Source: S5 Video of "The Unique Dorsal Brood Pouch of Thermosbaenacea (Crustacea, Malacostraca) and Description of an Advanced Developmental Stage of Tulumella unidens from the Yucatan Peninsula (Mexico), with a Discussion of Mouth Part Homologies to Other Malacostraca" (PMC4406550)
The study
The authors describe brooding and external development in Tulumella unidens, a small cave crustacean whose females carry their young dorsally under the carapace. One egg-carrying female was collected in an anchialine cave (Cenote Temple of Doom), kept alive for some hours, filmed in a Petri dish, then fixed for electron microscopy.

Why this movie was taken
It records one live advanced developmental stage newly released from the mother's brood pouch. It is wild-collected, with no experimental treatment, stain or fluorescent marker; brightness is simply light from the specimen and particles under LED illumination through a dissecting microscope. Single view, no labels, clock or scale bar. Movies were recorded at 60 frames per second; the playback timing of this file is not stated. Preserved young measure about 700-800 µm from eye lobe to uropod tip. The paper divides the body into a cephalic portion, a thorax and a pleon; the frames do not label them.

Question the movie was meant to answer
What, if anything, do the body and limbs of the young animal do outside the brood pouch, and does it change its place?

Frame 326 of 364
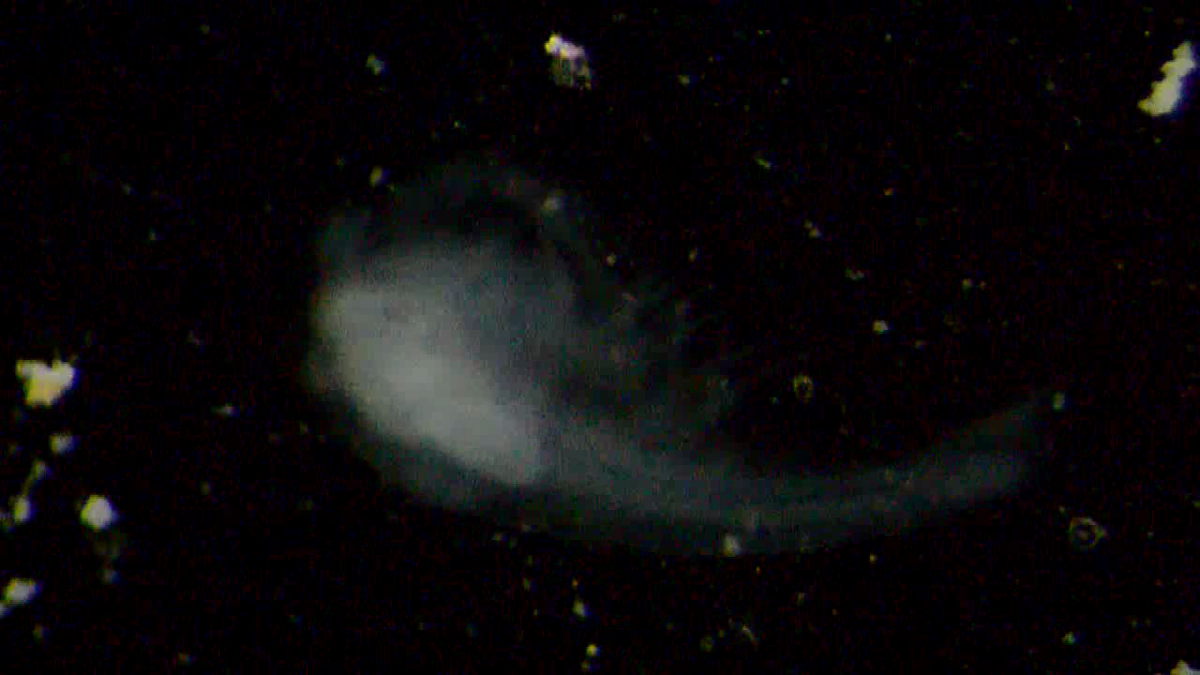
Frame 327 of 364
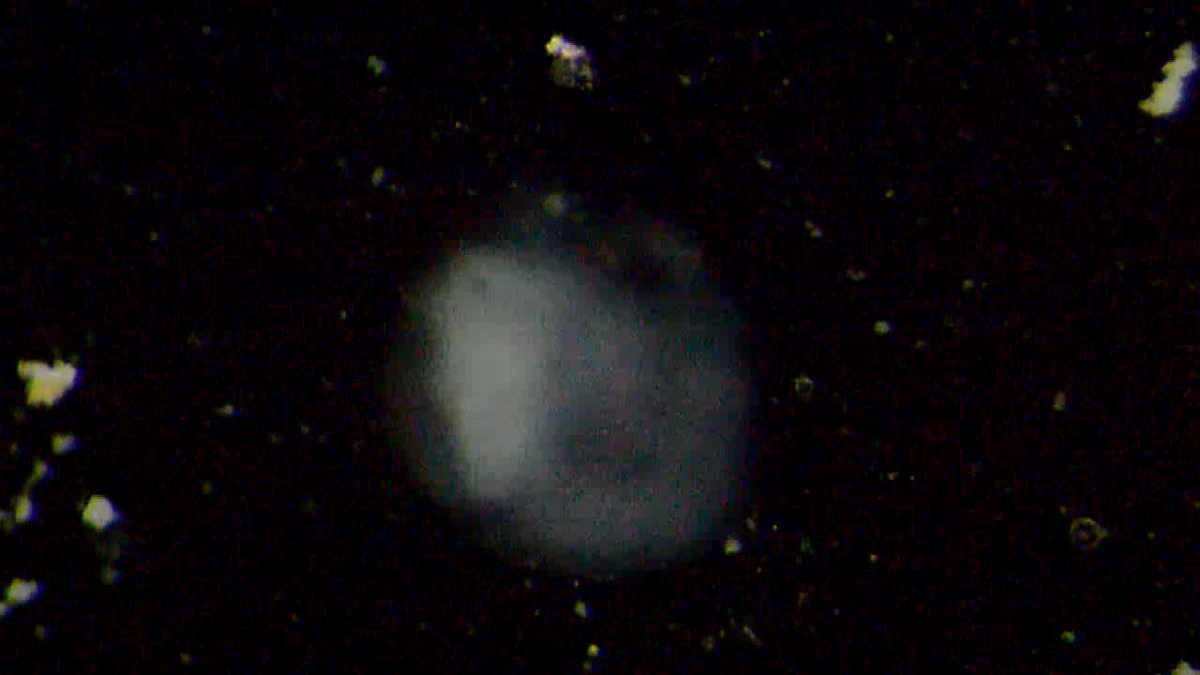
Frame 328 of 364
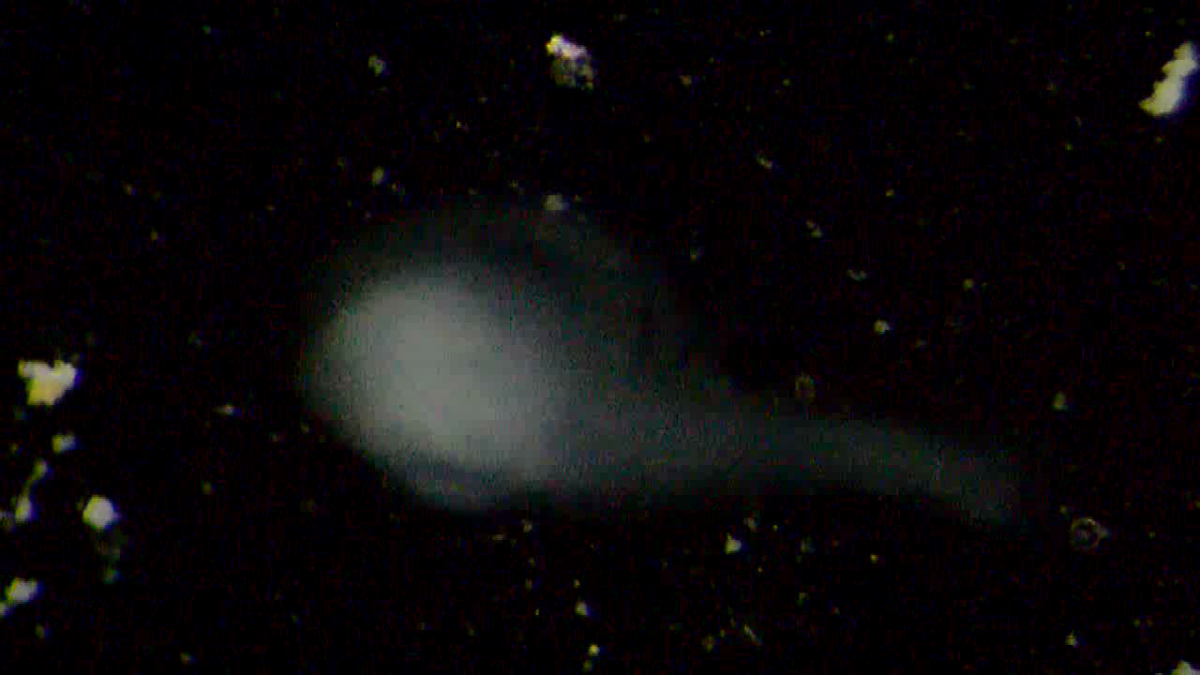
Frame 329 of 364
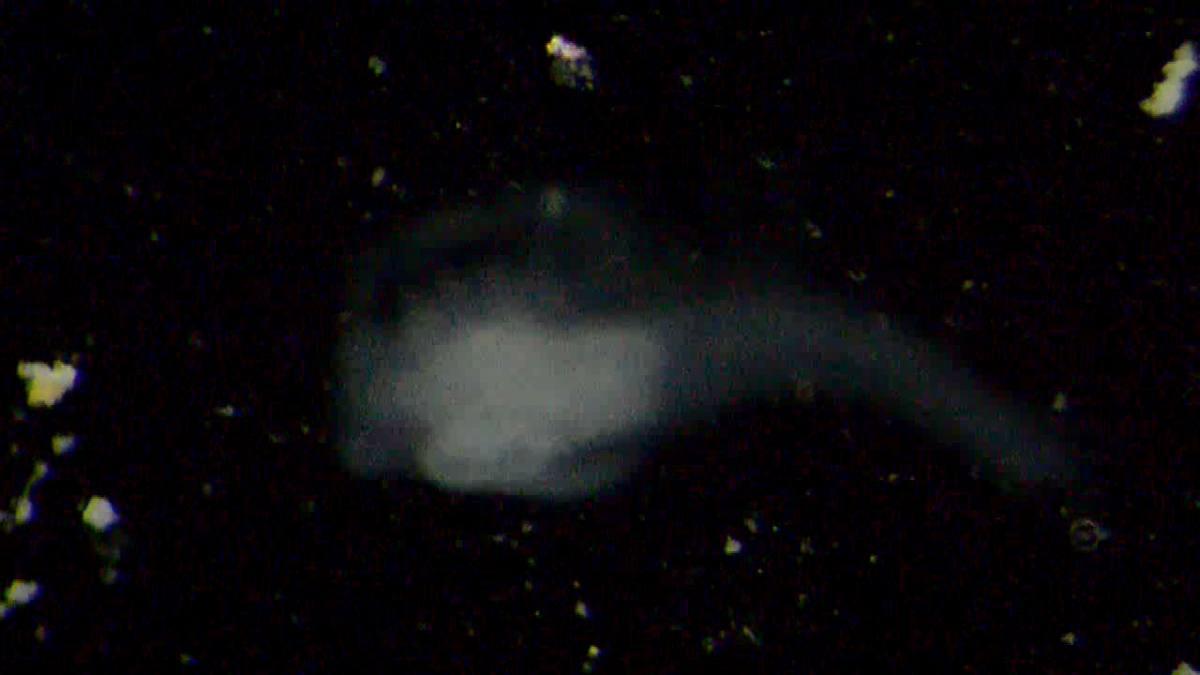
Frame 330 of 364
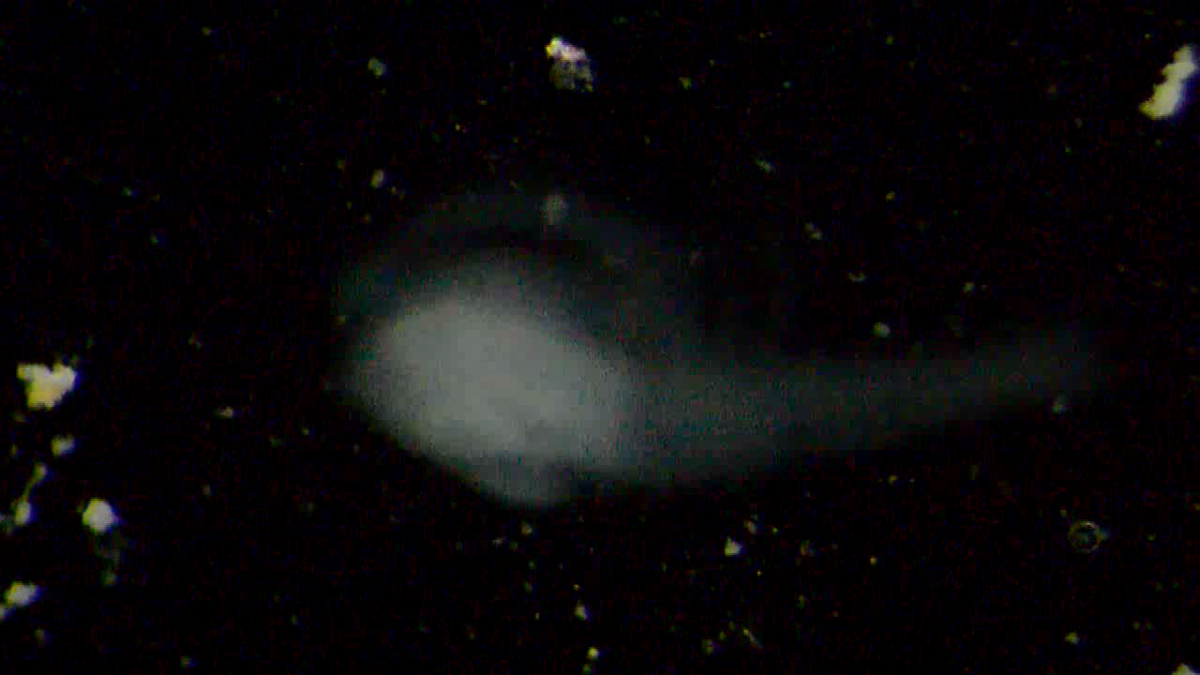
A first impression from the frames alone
Curl, straight, dorsal arch and ventral bend in successive frames: a true fast flip or a time gap?. Seen: four very different poses occupy neighbouring frames without obvious motion smear, whereas the first curl and uncurl took tens of frames. The notes favour missing frames. Against a long gap, debris position and focus stay almost constant here although both wandered elsewhere in the movie. Against a true flip at the native rate, debris does streak at frame 350, so exposure is long enough to smear fast motion. Inference: either a short stretch is missing, or the young has a second, much faster motor mode alongside its slow curl. The second option would mean that escape-like circuits work while yolk probably remains.

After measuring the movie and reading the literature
Newborn cave crustacean makes one fast tail flip
In the one film of a free young, a cave crustacean described as flexing only slowly makes a single very fast curl-and-straighten movement, about thirteen times faster per frame than the quickest step of its slow curl.

The deciding tests, timestamps and raw or high-speed footage, could not be run. What follows rests on one event in one animal, in the only film of a free young.

For most of S5 the young bends gently: it curls ventrally over about 30 frames and later opens over about 70. At frames 326-330 it goes from extended to fully curled, re-extends, arches dorsally and straightens. Yolk-to-tip distance changes by about 300 px per frame in the first two steps, against at most 23 px in the slow curl. The first reader's observation is confirmed.

Missing time is the less likely explanation. Debris moves 1.1, 0.6, 0.6 and 2.2 px over the four steps, against a movie median of 1.2. A first step this small occurs in only 2.3% of 15-frame intervals but in 12% of 5-frame intervals, so debris alone leaves room for short gaps. Two compression cycles constrain these: a 12-frame cycle and an independent 15-frame cycle both keep their phase across the event. After it, however, the 15-frame phase rests on two pulses, and frame 327 carries an off-cycle noise peak. A cut made before both encodings would escape this test. S4 shows the grey damage left when its stream starts without a keyframe; the flip frames are clean.

The main difficulty is sharpness. Body texture falls at most 7% during the flip, but 27% in the camera jolt at frame 350. Either exposure was short relative to the file interval, frames were evenly thinned, or the body paused at each pose; these were not separated. In S3 an adult antenna also moves far between frames with, by eye, less smear than step. Even thinning would lengthen the flip but not change its ratio to the slow curl. The duration, 67 ms at 60 frames per second, is conditional.

Afterwards the yolk lies about 75 px (roughly 80 um) from its earlier place relative to debris and the axis has turned about 25 degrees. This is weak evidence of locomotion. The slow curl alone shifts the yolk by about 70 px, reversibly; the young had already drifted some 36 px from frame 1 to 326; and part of the change may be roll. The poses compared here are both extended, and the shift lasts to the end.

The paper says that the young flip 'slowly' and are 'incapable of moving around'; Fig 1I shows only slow bending. This event qualifies 'slowly' and does not overturn 'incapable'. Fast flexion is well known in malacostracans. What remains new is one apparent case in a brooded thermosbaenacean. Escape function, circuitry, trigger and yolk state were not tested.

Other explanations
1. Missing frames or splice, about 12%. For: abrupt, unsmeared poses; short gaps fit the debris statistics; an off-cycle noise peak at 327. Against: several gaps in a row, total constrained by both cycles, no decoding damage of the kind seen in S4. A cut made before both encodings would escape the cycles and is limited only by debris and focus continuity.
2. Evenly thinned file: not an alternative to a flip, but it would lengthen it. A 15-frame cycle allows some thinning factors. Not tested; the playback rate is unstated.
3. Passive displacement by touch, jet or knock, about 6%. For: handling with forceps and pipettes is mentioned; a camera jolt follows at 350. Against: no tool seen, debris moves at most 2.2 px per step, and full curl followed by dorsal arch implies active bending. An active flip triggered by an unseen touch or flow is not excluded.
4. Decoder fault, about 2%. Against: each frame shows one complete, clean animal; S4's fault looks different.

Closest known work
Nearest for this animal: PMC4406550 (opened), same animal and film. Same: hind-body flipping outside the pouch. Left as new: one fast event, in contrast to 'slowly'.
Nearest for the movement: PMC10068603 (opened passages), krill caridoid escape: extension, then flexion in 42 ms of a 322 ms stroke. Same: fast ventral flexion. Differs: free-swimming krill, real propulsion. It says the response is unique to malacostracans, so a fast flip in a malacostracan is not itself new.
PMC4517965 (opened passages): decapod tail-flip motor neurons. Differs: anatomy, no thermosbaenacean.
PMC10748474 (opened passages): Tethysbaena upside-down swimming; no fast flip in the passages found.
PMC12481149 (opened passages): Tethysbaena genome; no such behaviour found.
PMC9808059 (listed, not opened): crayfish giant-neuron review.
Six searches gave no report of a fast flip in thermosbaenacean young; older development papers were not available, so absence in print is not established.

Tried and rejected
Frame-difference ranking finds 327-330 among the five largest changes but cannot separate gap from flip. Near-duplicate frames occur only at about 10-23. Timestamps unavailable. The 15-frame cycle was not clearly recovered in S1-S4, so a camera origin is inferred. Tail edge widths were unusable. Exposure from jolts other than 350 was inconclusive: defocus fits almost equally well. First debris-shift script failed and was rewritten.

